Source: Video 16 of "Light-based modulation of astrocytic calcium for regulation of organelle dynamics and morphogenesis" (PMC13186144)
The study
The authors work with cultured primary astrocytes from newborn rat cortex. They image calcium and labelled organelles together in living cells, change calcium with light or drugs, and ask how organelle movement in the cell's long processes relates to calcium.

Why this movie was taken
It is the solvent (DMSO) control for a photobleaching experiment in which other cells get the calcium chelator BAPTA-AM. Cells express mCherry-Rab5a (magenta, early endosomes) and the calcium sensor GCaMP6f (green, brighter when calcium rises). A region is bleached with a 561-nm laser so that labelled endosomes moving into it can be followed. Left ("-"): untreated; right ("+"): with DMSO. The caption says the white box marks the bleached area. Below each is a kymograph (position against time) of endosome movement; it is a still picture. Frames 0.5 s apart, printed clock 0 to 249 s, Airyscan Fast mode, playback 30 frames/s. Scale bar 5 µm.

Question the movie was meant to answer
How do early endosomes move in and around the bleached region, without treatment and with DMSO alone?

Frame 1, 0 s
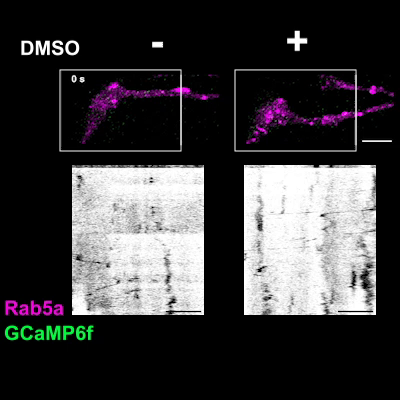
These astrocyte processes carry early endosomes, the compartments that receive freshly internalised membrane and cargo. Rab5a, a small GTPase, sits on their membranes in its GTP-bound form and recruits tethering and fusion effectors; an inactive pool stays in the cytosol. In other cells, Rab5 endosomes switch between stationary pauses and dynein- or kinesin-driven runs along microtubules, most of them short (PMC3167862), and calcium can influence this through motor adaptors or the cytoskeleton. The laser is about to destroy mCherry fluorescence in the boxed region, presumably leaving the endosomes in place but dark, so that labelled ones entering from outside can be followed. The DMSO cell tests whether solvent alone alters that traffic.

Both cells still appear unbleached: Rab5a fills the slender processes and their broadened parts inside the box, as bright puncta, probably single or clustered endosomes, over a fainter haze that may be cytosolic Rab5a or unresolved small vesicles. Labelled endosomes also lie in the process just beyond the box, a source for later entry. GCaMP6f follows the processes only dimly, largely masked by the brighter Rab5a, so nothing suggests a calcium rise, though a resting level cannot be read from this. One frame cannot show movement; the still kymographs, dark only briefly at the top, fit a bleach soon after the start.

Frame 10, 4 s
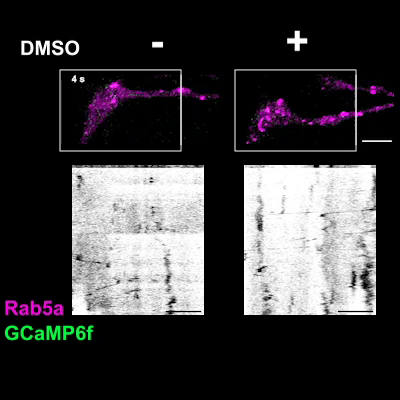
The early endosomes in both cells are mostly holding position, as expected if they are tethered or pausing between motor-driven runs. In the untreated process, the large Rab5a-bright structures at the bend and at the box edge stay put for the whole 4 s, and the labelled endosome just outside the box shifts too little to count as a run. In the DMSO cell, endosomes in the broadened part rearrange locally: by 4 s several bright puncta form a curved group along one side. This is probably short-range jostling, from brief motor pulls or diffusion within a crowded space, though small changes in focus could contribute. Neither cell shows a clear long run along its process.

Rab5a fluorescence remains inside both boxes, so the bleach has not happened yet and these seconds serve as a baseline. GCaMP6f stays dim beneath the Rab5a signal, with no calcium rise to link to the rearrangement.

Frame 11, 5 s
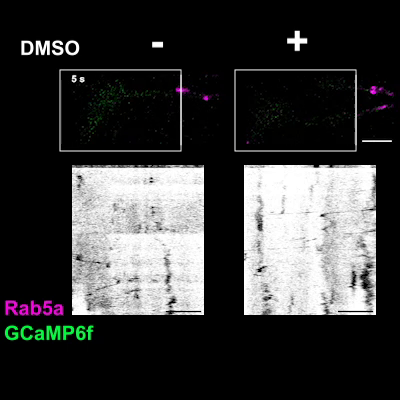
The bleach has now cut both cells' early endosomes into a dark population inside the box and a labelled one outside. Within 1 s, the box loses nearly all mCherry-Rab5a signal, far too fast and sharply bounded for endosomes to have left or Rab5a to have come off their membranes. The endosomes are presumably still there, unseen. Just beyond the box the fainter haze also dims, and the DMSO cell loses a bright endosome beside the edge, probably through stray laser light and, for the haze, exchange of soluble Rab5a with the bleached region.

Labelled endosomes survive farther out in both cells, and the untreated cell keeps its cluster at the boundary. Its outer endosome shifts roughly 0.5 µm away from the box, too little to call a run. The DMSO cell's one punctum inside, at the process tip, was already there at 4 s, so it probably escaped bleaching.

GCaMP6f now faintly outlines both processes, because bright Rab5a no longer masks a dim resting signal. This is not evidence of a calcium rise.

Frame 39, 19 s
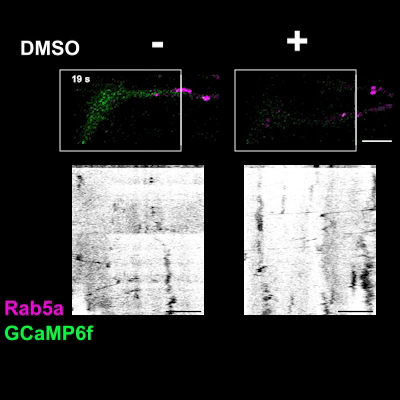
The untreated astrocyte now raises cytosolic calcium, shortly after sending a labelled endosome into its bleached process. GCaMP6f climbs first at the narrow end by about 17 s, in the bend by 18 s, and by 19 s along most of the boxed process, weakening toward the boundary. This order suggests a local rise spreading from the narrow end. Release from the ER or entry from outside could supply it. Spontaneous transients are common in cultured astrocytes, though a delayed laser effect cannot be excluded.

A small Rab5a punctum emerges from the boundary cluster around 12 s and travels about 3 µm inward by 15.5 s, roughly 0.8 µm/s, which suggests motor transport. It then stays at that spot through 19 s. It stopped about 2 s before calcium began to climb around it, so this rise did not cause the stop, although it could help to hold the endosome there.

In the DMSO cell, a faint endosome already inside the lower branch runs about 3 µm outward between 12.5 and 15 s, at about 1 µm/s, and parks roughly 2 µm from the box edge. A labelled or relabelled endosome can therefore head back toward the edge within seconds of the bleach. Faint puncta also show in the broadened part by about 11 s, without a visible delivery track or a clear calcium rise.

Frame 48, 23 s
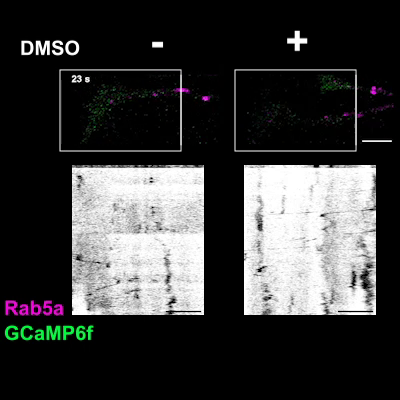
The untreated astrocyte is now clearing its calcium rise, while the DMSO cell starts one of its own. GCaMP6f in the untreated process fades from about 20 s to 23 s, leaving a weaker signal mainly around the bend. Pumps returning calcium to the ER or out of the cell probably drive this, with dilution by diffusion. The endosome that stopped before the peak stays put as calcium falls, so the decline does not promptly restart it. Another faint Rab5a punctum becomes visible at the bend by 21 s and also stays; no track shows whether it travelled there or was relabelled by Rab5a exchange.

In the DMSO cell, GCaMP6f brightens abruptly in the upper branch around 23 s, but not in the lower branch or the broadened part, suggesting a branch-restricted transient. Solvent therefore does not abolish calcium activity. In the lower branch, a faint punctum leaves the neighbourhood of the parked endosome and moves roughly 2 µm deeper between 20.5 and 22.5 s, near 1 µm/s, then holds. This fits a short motor-driven run at low calcium, while its brighter neighbour does not move.

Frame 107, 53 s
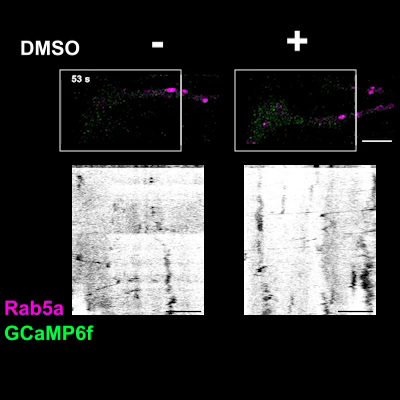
The untreated astrocyte is exchanging endosomes across the bleach boundary in both directions. A small punctum creeps about 1.5 µm from the bend into the neck between 22 and 26 s. Between 33 and 36 s another, probably the endosome that had entered earlier, runs about 2 µm back toward the boundary at 0.7 µm/s, while a fainter one moves deeper into the neck. As the outward one arrives, the boundary cluster divides: by 38 s its larger body sits about 1.3 µm inside and the smaller just outside, and both then barely move. Passing in opposite directions suggests that both motor polarities act in this neck. Neighbouring endosomes may simply have separated, as true fission is not resolved. A focus change near 32 s brings up neck haze but cannot produce these tracks. Calcium is low throughout them.

In the DMSO cell, the upper branch fires again at 28 s and weakly at 33 s, so its transient repeats every 5 s or so before stopping. At 53 s GCaMP6f starts to brighten across the broadened part and its neck. Puncta in the broadened part persist without delivery tracks, so Rab5a exchange onto bleached endosomes is as plausible as arrival. The lower-branch endosome creeps about 1 µm inward.

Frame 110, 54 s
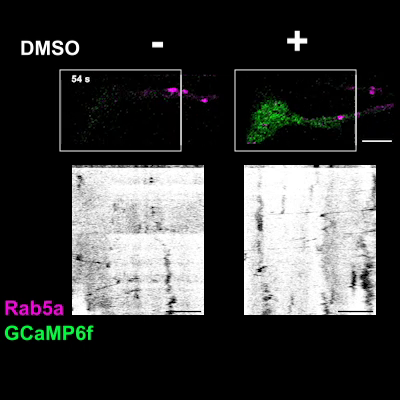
The DMSO-treated astrocyte is now building a strong calcium rise that starts in the broadened part of its process and reaches into the lower branch. GCaMP6f climbs there over about 1.5 s, the neck close behind, and the branch, up to about the labelled endosome, brightens clearly only toward the end. This steady, ordered climb, with Rab5a structures staying sharp, rules out refocusing. Regenerative calcium release from the ER through IP3 receptors could drive it, as in other astrocytes, but entry across the plasma membrane or diffusion from the broadened part would look similar here. The upper branch stays dim, so the rise is again compartmentalised.

The lower-branch endosome shifts only about 0.2 µm, within its usual jitter, so it does not start a run as calcium climbs. A very faint Rab5a punctum in the neck may be moving toward the lower branch, but GCaMP6f is too bright around it to be sure. Puncta in the broadened part become harder to see, probably masked by GCaMP6f. The untreated cell remains dim, its boundary endosomes holding position.

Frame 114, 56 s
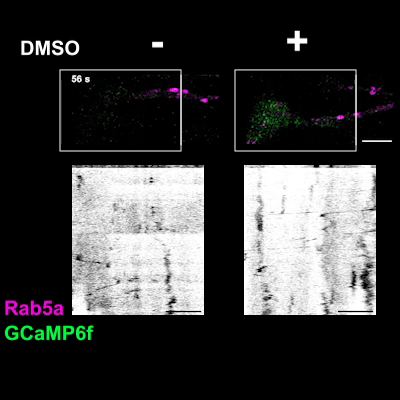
The DMSO-treated astrocyte is now clearing its calcium rise while a faint endosome travels out of the neck into the lower branch. GCaMP6f peaks at about 54–55 s and falls to half or less by 56 s in the broadened part, the neck and the branch. The three decline together, so the branch looks dark first mainly because it peaked lower. SERCA pumps refilling the ER and extrusion across the plasma membrane probably drive the fall. GCaMP6f takes time to release calcium, so the true decline may be somewhat faster.

The faint Rab5a punctum comes clear of the GCaMP6f glare at the inner end of the branch by 55.5–56 s and advances roughly 2 µm toward the box edge during this interval, near 1 µm/s. That speed suggests motor transport, and it continues while calcium is near its peak and falling, so this endosome is not arrested by the transient. The bright lower-branch endosome, by contrast, holds its position as it did through the rise. Two neighbours in the same calcium signal thus behave differently. The untreated cell's boundary endosomes also stay put, without a calcium rise.

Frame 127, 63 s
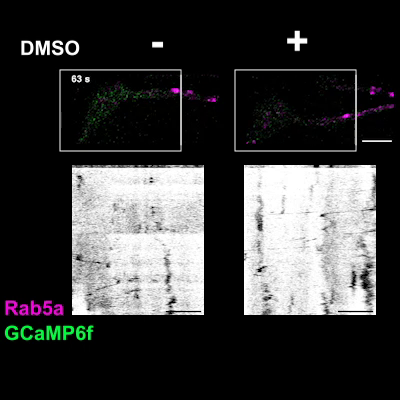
The DMSO-treated astrocyte is now carrying endosomes out of its bleached lower branch. The faint endosome that came through the neck continues about 4 µm toward the box edge, at about 1.1 µm/s, and reaches the parked bright endosome at 59.5 s. The bright one then moves about 1.5 µm outward by 61 s. The two may have been drawn along together, or the bright one released by chance; falling calcium could also have contributed, but its neighbour was already moving during the peak. Another Rab5a punctum appears in the upper branch at the edge of view by 62–63 s, probably arriving from beyond it.

In the untreated process, labelled endosomes near the boundary also drift outward. The outermost moves a little over 1 µm between 60 and 63 s, suggesting a short motor-driven run, the smaller boundary endosome about 0.6 µm and the larger one still less. The graded distances leave open some local stretching or shift of the process. The outer endosomes briefly dimmed at 57–58 s but returned in place, so that was probably a focus change.

GCaMP6f brightens along the untreated bend, narrow end and neck at 63 s, beginning a new calcium rise.

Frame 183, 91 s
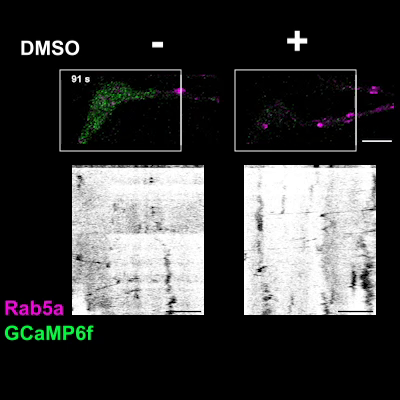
The DMSO-treated astrocyte has just delivered a bright endosome several micrometres into its bleached branch, while the untreated cell has fired a second strong calcium rise. The endosome comes into view in the outer process at about 66 s, moves inward at roughly 0.9 µm/s, reaches the box edge by 73–74 s, lies beside the parked endosome for about 2 s, then continues to about 7 µm inside by 81 s and stays near there. A fainter one runs ahead of it from the branch through the neck at about 1.5 µm/s between 77 and 81 s. No calcium rise shows on this route, so neither run needs one.

The weaker untreated rise peaks at 64 s and fades by about 72 s. A smaller one follows at 83–84 s, narrow end first, and at 91 s GCaMP6f is bright across bend and narrow end, tapering off before the boundary endosome. This segment therefore seems to be a recurrent release or entry site. The small boundary endosome strays about 2 µm outside by 86 s and returns by 90 s, a reversal suggesting opposing motors; the larger one shuttles within about 1 µm. The bend punctum reappears abruptly at 68 s where it lay at 20–33 s, which favours refocusing.

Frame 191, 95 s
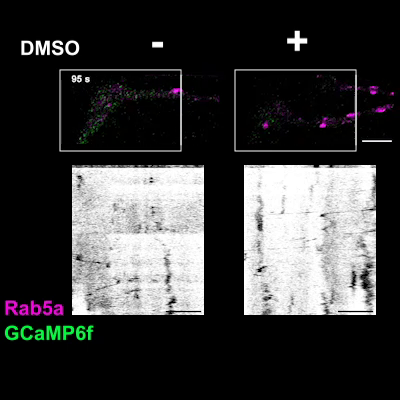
The untreated astrocyte is now clearing its second calcium rise, while the DMSO cell sends another endosome toward its bleached region. GCaMP6f peaks at about 92 s, nearly reaching the boundary endosome, then falls to about a fifth of its height within a further 2 s and fades out by 95–96 s. This is close to the pace of the DMSO cell's fall after 54 s, so clearance looks similar in the two cells. The bend and narrow end dim together, so removal probably occurs along the whole segment.

The boundary endosome shifts inward by about 0.3–0.4 µm around the peak and early fall, then holds. This is within its earlier shuttling range; calcium here only weakly reaches it, so this says little about whether calcium arrests movement. The bend punctum reappears as GCaMP6f fades, consistent with masking.

In the DMSO lower branch, an endosome near the edge of view moves roughly 1.5–2 µm toward the box between 93 and 95 s, probably by motor transport. The deep endosome stays within about 0.5 µm, and calcium remains low.

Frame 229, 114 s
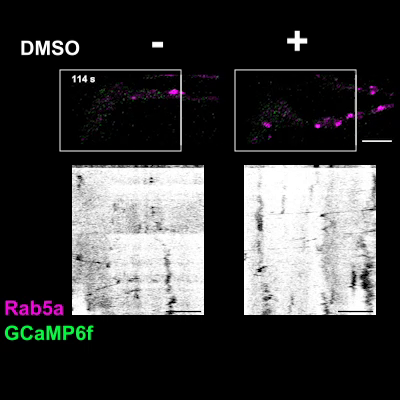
The DMSO-treated astrocyte is repeatedly feeding early endosomes into both its bleached branches. In the lower branch, one outer endosome reaches the box edge by 97 s, backs off about 1 µm, and is overtaken by a second arriving at about 1 µm/s, so that both lie at the edge by 107 s. From the edge group a distinct endosome then moves to about 3 µm inside between 108 and 111 s and holds. The deep endosome creeps roughly 1 µm farther in. Calcium stays low here, so these deliveries need no strong rise.

In the upper branch, GCaMP6f flashes for about 1.5 s, peaking near 98 s, while an endosome that came from the outer process crosses the edge and reaches about 3.5 µm inside by 100 s. It moves during the flash and stops as calcium returns to rest, so the transient does not arrest it; whether it helped the run cannot be told from one case.

The untreated cell's calcium settles to a dim level, yet its boundary endosome moves only about 0.5 µm, so clearance does not promptly release it. At about 114 s its bend fades abruptly while Rab5a along the neck and a parallel thin process appears, probably a focus change, so the new neck punctum is not proof of arrival.

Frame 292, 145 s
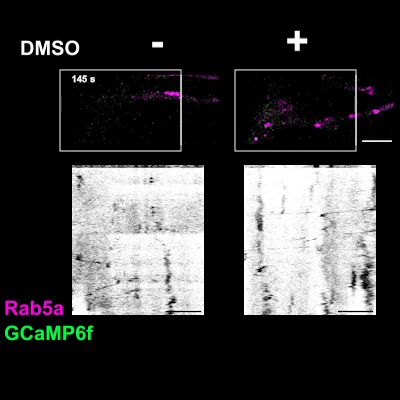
The DMSO-treated astrocyte is now passing endosomes through the bleached branch and on into the broadened part while calcium stays low. The endosome that had entered about 3 µm dims but remains visible near 4 µm until 129 s, when a body runs about 2 µm inward from there and docks against the deep endosome by 131 s. A fainter punctum creeps deeper from the deep endosome between about 119 and 131 s. At 135 s another separates from it, crosses the neck at roughly 1.4 µm/s and stops beside the bright endosome of the broadened part by 140 s. This is direct evidence of delivery by runs and stops. A bright endosome appears at the process tip by 121 s, from the edge of the imaged area, and holds.

In the untreated neck, a punctum runs about 4–5 µm outward to the boundary endosome between 126 and 128.5 s, near 2 µm/s, so traffic leaves the bleached process too. The boundary endosome alternately looks compact and stretched, reaching nearly 3 µm at 145 s, probably as neighbours slide apart or one is pulled into a tubule. No calcium rise shows, but the faded bend may be out of focus, so a weak one could be missed.

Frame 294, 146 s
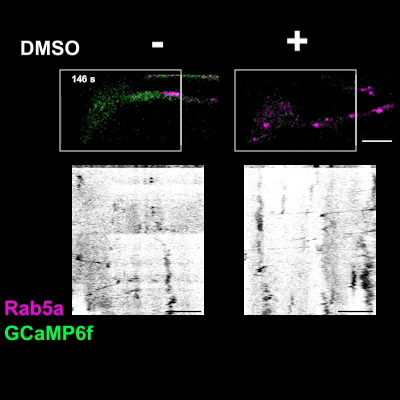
The untreated astrocyte is now launching a third strong calcium rise, with the parallel thin process joining in. Within half a second GCaMP6f brightens in the bend and along the whole visible length of the thin process, which is already at its maximum, while the neck stays dim. By the next time point the neck shines up to the boundary endosome. This order suggests spread from the bend into the neck at roughly 10 µm/s, as regenerative ER release could produce, though a separate, later neck release would look similar. The near-simultaneous start in the thin process suggests a shared trigger or an out-of-view connection, and it may belong to this cell or a neighbour. Its faster climb means the origin could lie there rather than in the bend.

The boundary endosome holds within its usual jitter, and neck Rab5a is probably masked. The bend's clear response shows that it remains sufficiently in focus to report a strong rise, easing my earlier concern. The DMSO cell stays at low calcium, its endosomes shifting 0.5 µm at most.

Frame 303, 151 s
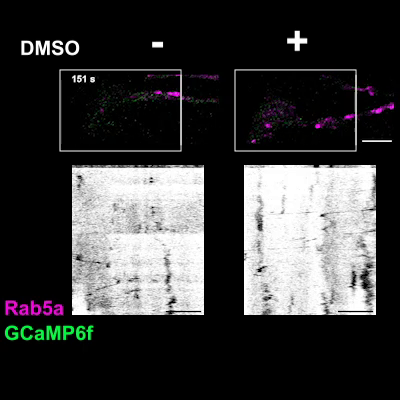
The untreated astrocyte is now clearing its third calcium rise, and its boundary endosomes are separating as calcium falls. GCaMP6f peaks near 147 s, when the rise also extends past the boundary endosomes into the outer process, far more strongly than in earlier events. The bend and neck then fade over about 4 s, roughly twice as long as after the second event, so release or entry may have continued past the peak. The parallel thin process peaked first and has lost most of its signal by about 148 s, perhaps because it started earlier or has more membrane per volume.

The Rab5a-bright boundary body begins to split by 148 s, and by 149 s its inner part lies about 2.5 µm from the outer one, then holds. The gap favours neighbouring endosomes over one stretched tubule, though a thin link could be unresolved. They were already drawing apart at 145 s, before this rise, so falling calcium need not be the trigger. The bend punctum reappears, probably unmasked.

In the DMSO cell, calcium stays low, the edge endosome creeps about 0.5 µm inward, and the deep one holds.

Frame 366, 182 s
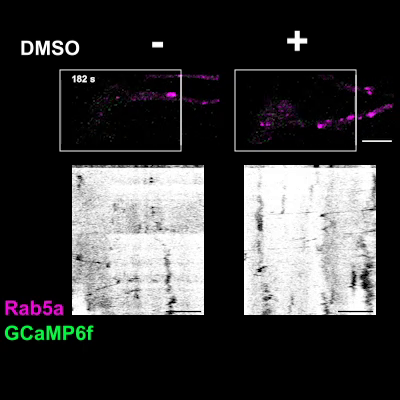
The untreated astrocyte is now moving its separated boundary endosomes in opposite directions. GCaMP6f rises again at 152 s in neck, bend and outer process, weaker than before, and lingers until about 158 s. The inner body stays parked through this and sets off at 159 s, running inward about 2.5 µm by 162 s at 0.8–1 µm/s, then slowing to lie another 1 µm or so farther in before fading by 173 s. Its departure as calcium returns to rest would fit release from a calcium-induced pause, but one case cannot show that. A smaller Rab5a punctum leaves the boundary at 174 s and travels about 4 µm outward by 181 s, at 0.6 µm/s, while the main boundary body shifts little. Independent directions strengthen the reading of several endosomes rather than one stretched tubule.

In the DMSO cell, calcium stays low while an outer endosome moves 3–4 µm toward the box from about 164 s and parks about 2 µm outside it by 174 s. The deep and edge endosomes hold, and Rab5a gradually fills the branch between them, through small arrivals or Rab5a exchange. The tip endosome slides to the border of the imaged area from about 163 s and fades there by 180 s, so it probably left the field.

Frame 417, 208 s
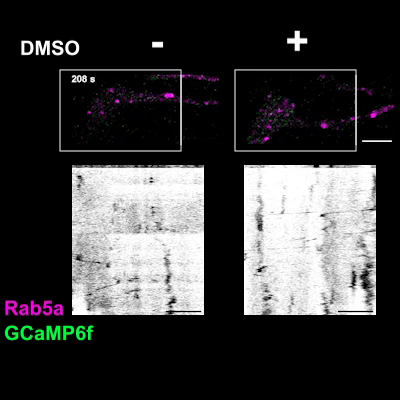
The astrocytes are now mostly parking their early endosomes, and more of those endosomes are visible inside the bleached regions. In the DMSO cell, a new elongated Rab5a body appears from about 184 s, more than 2 µm from where the tip endosome was lost, brightens by about 206 s and holds. Its different place argues against the old tip endosome merely returning to focus; unseen delivery or Rab5a loading onto a bleached endosome fits better. The deep branch endosome drifts back toward the box edge by under 1 µm, and the outer one holds. At 201 s GCaMP6f jumps about fivefold in the outer process for roughly 1 s and reaches weakly through the lower branch, sparing the broadened part. No endosome there starts a run with it.

In the untreated cell, a bright punctum at the bend, already clear by 202–204 s, shifts within about 1 µm and lies near the mouth of the neck at 208 s. Several others around the bend stand out only at 208 s; their joint appearance without tracks favours a focus change. The boundary endosome shifts inward only about 0.4 µm. Pausing or tethering dominates, whether calcium is low or briefly high.

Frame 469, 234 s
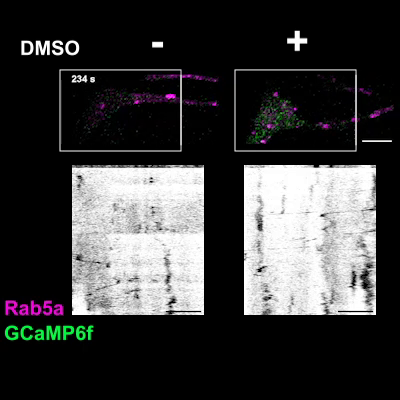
The untreated astrocyte is now shuttling endosomes both ways between its bend and the bleach boundary, at low calcium. The punctum at the mouth of the neck runs about 3 µm outward between 208 and 210 s, near 1.6 µm/s, and parks in the neck beside a smaller one until about 226 s. The small one's neighbour continues outward from 217 s and reaches the boundary endosome by 218.5 s. Meanwhile another endosome moves about 5 µm inward through the bend between 212 and 222 s. These tracks show motor-driven traffic in both directions, so not every change here is focus.

The DMSO cell fires its compartments one after another. GCaMP6f rises briefly in the broadened part at 213 s and in the upper branch at 216 s. At 232–233 s it brightens faintly in the outer process and lower branch, then more strongly in the broadened part at 233–234 s, an order that suggests weak inward spread. Its deep, edge and outer endosomes shift by about 0.5 µm at most, but a small punctum races past them, from about 2 µm outside to the deep endosome between 225 and 228.5 s, about 2.4 µm/s. Parked and fast endosomes thus share the same process.

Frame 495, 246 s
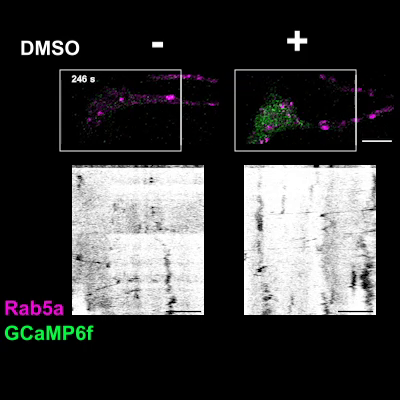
The DMSO-treated astrocyte is now firing its broadened part again, in a series of quickening calcium rises. After the 234 s rise fades by about 238 s, a weaker one peaks at 241 s, and at 246 s GCaMP6f jumps within one time point to its strongest level of the series, with weaker signal at the neck. Refiring within 5–8 s suggests that the local release machinery, perhaps IP3 receptors on a refilled ER, had recovered, although calcium entry could also recur. The lower branch shows no clear rise, supporting limited spread from this site.

In that branch the deep and edge endosomes hold and the outer one shifts about 0.5 µm, so parking continues before and into the rise. Puncta in the broadened part rearrange locally without traceable runs.

The untreated cell stays at low calcium while its neck endosomes part company. A smaller one runs outward from about 7 µm inside to the boundary endosome between 237 and 240 s, about 1.3 µm/s, as its brighter neighbour moves inward by about 2.6 µm in steps, ending at the bend's mouth by 246 s. Opposite departures from one parking spot again suggest that both motor polarities work along this neck.

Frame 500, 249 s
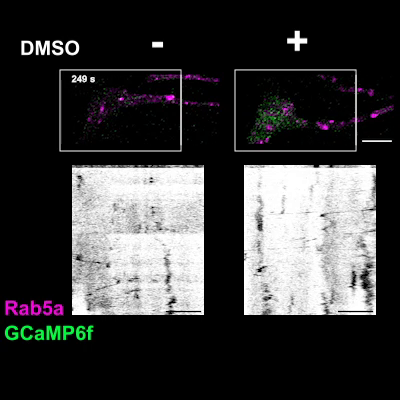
The DMSO-treated astrocyte is now partly clearing the calcium rise in its broadened part. GCaMP6f peaks at about 247 s, loses roughly half its rise within about 1 s, then levels off through 249 s well above its resting level, with little signal spreading into the lower branch. The first drop is at least as fast as the one after 54 s, but that one continued to near baseline; the plateau suggests that release or entry continues here while pumps remove calcium.

In the lower branch, the two-part deep endosome rearranges: by 248 s a small Rab5a punctum lies about 1.5 µm from the main body, toward the box edge, and then holds. The companion probably slid away under a brief motor pull, though fission is unresolved. Calcium there is low, so no local rise is needed.

The untreated cell's boundary and neck endosomes hold. One bend punctum appears nearly 1 µm closer to the neck at the end, but a focus change could explain it. To the end, then, both cells mix short movements with long pauses; DMSO prevents neither transport nor calcium rises, but one cell per condition cannot exclude subtler effects.

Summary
Early endosomes in these astrocyte processes spend most of their time parked and move in short, fast runs (about 0.6–2.4 µm/s, mostly 2–6 µm) that probably reflect motor pulling on microtubules. The bleach, between 4 and 5 s, darkened Rab5a-labelled endosomes inside each box and left labelled ones outside. In the untreated cell, endosomes entered or moved deeper at 12–16, 159–162 and 212–222 s, and others ran outward within or out of the bleached process at 33–36, 126–128, 174–181, 208–210 and 237–240 s. In the DMSO cell, a bright endosome came from the outer process to about 7 µm inside between 66 and 81 s, others followed at 103–111 and 225–228 s and, in the upper branch, at about 98–100 s; one left the deep group and crossed into the broadened part at 135–140 s, and another ran outward at 53–59 s. Some Rab5a also returned without visible tracks. Meanwhile, GCaMP6f reported local calcium rises: strong ones near 19, 92 and 147 s in the untreated process, with weaker ones near 64, 84 and 152 s; and in separate DMSO compartments at 23, 28, 98 and 216 s (upper branch), 54, 213, 234, 241 and 247 s (broadened part) and 201 s (outer process and lower branch). ER release or calcium entry could supply them.

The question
The movie answers this largely. In both conditions, endosomes enter the bleached region in short runs, pause for long periods and also leave or reverse, so DMSO does not abolish traffic. The intervals at 12–16 and 159–162 s (untreated) and 66–81, 108–111 and 135–140 s (DMSO) show inward movement best. The printed kymographs agree: their dark band at the top matches the 5 s before the bleach, so their time axis spans the movie, and they show mostly vertical streaks (parked endosomes) with slanting ones at about 160 s (untreated) and 80 s (DMSO) that match runs seen in the frames. One cell per condition, focus changes near 32, 57 and 114 s in the untreated cell, and Rab5a return without tracks prevent comparison of rates, and the effect of BAPTA cannot be judged here.

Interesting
1. Calcium rises recur at particular sites and often stay within one branch or swelling. This could reflect local ER release sites or calcium entry sites; both are proposed for astrocyte microdomains (PMC8533159). I am fairly sure of the pattern, not the source. Blocking IP3 receptors, removing external calcium and imaging the ER would separate them.

2. Rab5a puncta reappear in bleached areas, some delivered by visible runs and others without a track. On single endosomes in other cells, most Rab5 is mobile after bleaching (PMC8106955), so parked endosomes may reload soluble Rab5a, and Rab5a recovery would overstate transport. My confidence is low to moderate because focus changed. Bleaching single endosomes carrying a second, unbleached cargo label, with focus lock, would test it.

3. Endosomes stop, start and run whether local calcium is high or low. The DMSO outward run continued through the 54 s rise while a neighbour stayed parked, the upper-branch endosome entered during the 98 s flash, and the first untreated endosome stopped about 2 s before calcium climbed. Tethering, ER contacts or motor balance may matter more than local spikes, though resting calcium could still be required. My confidence is moderate for the weak coupling, low for the cause. Tracking many endosomes against local calcium, with microtubules and ER labelled and calcium uncaged locally, would test it.

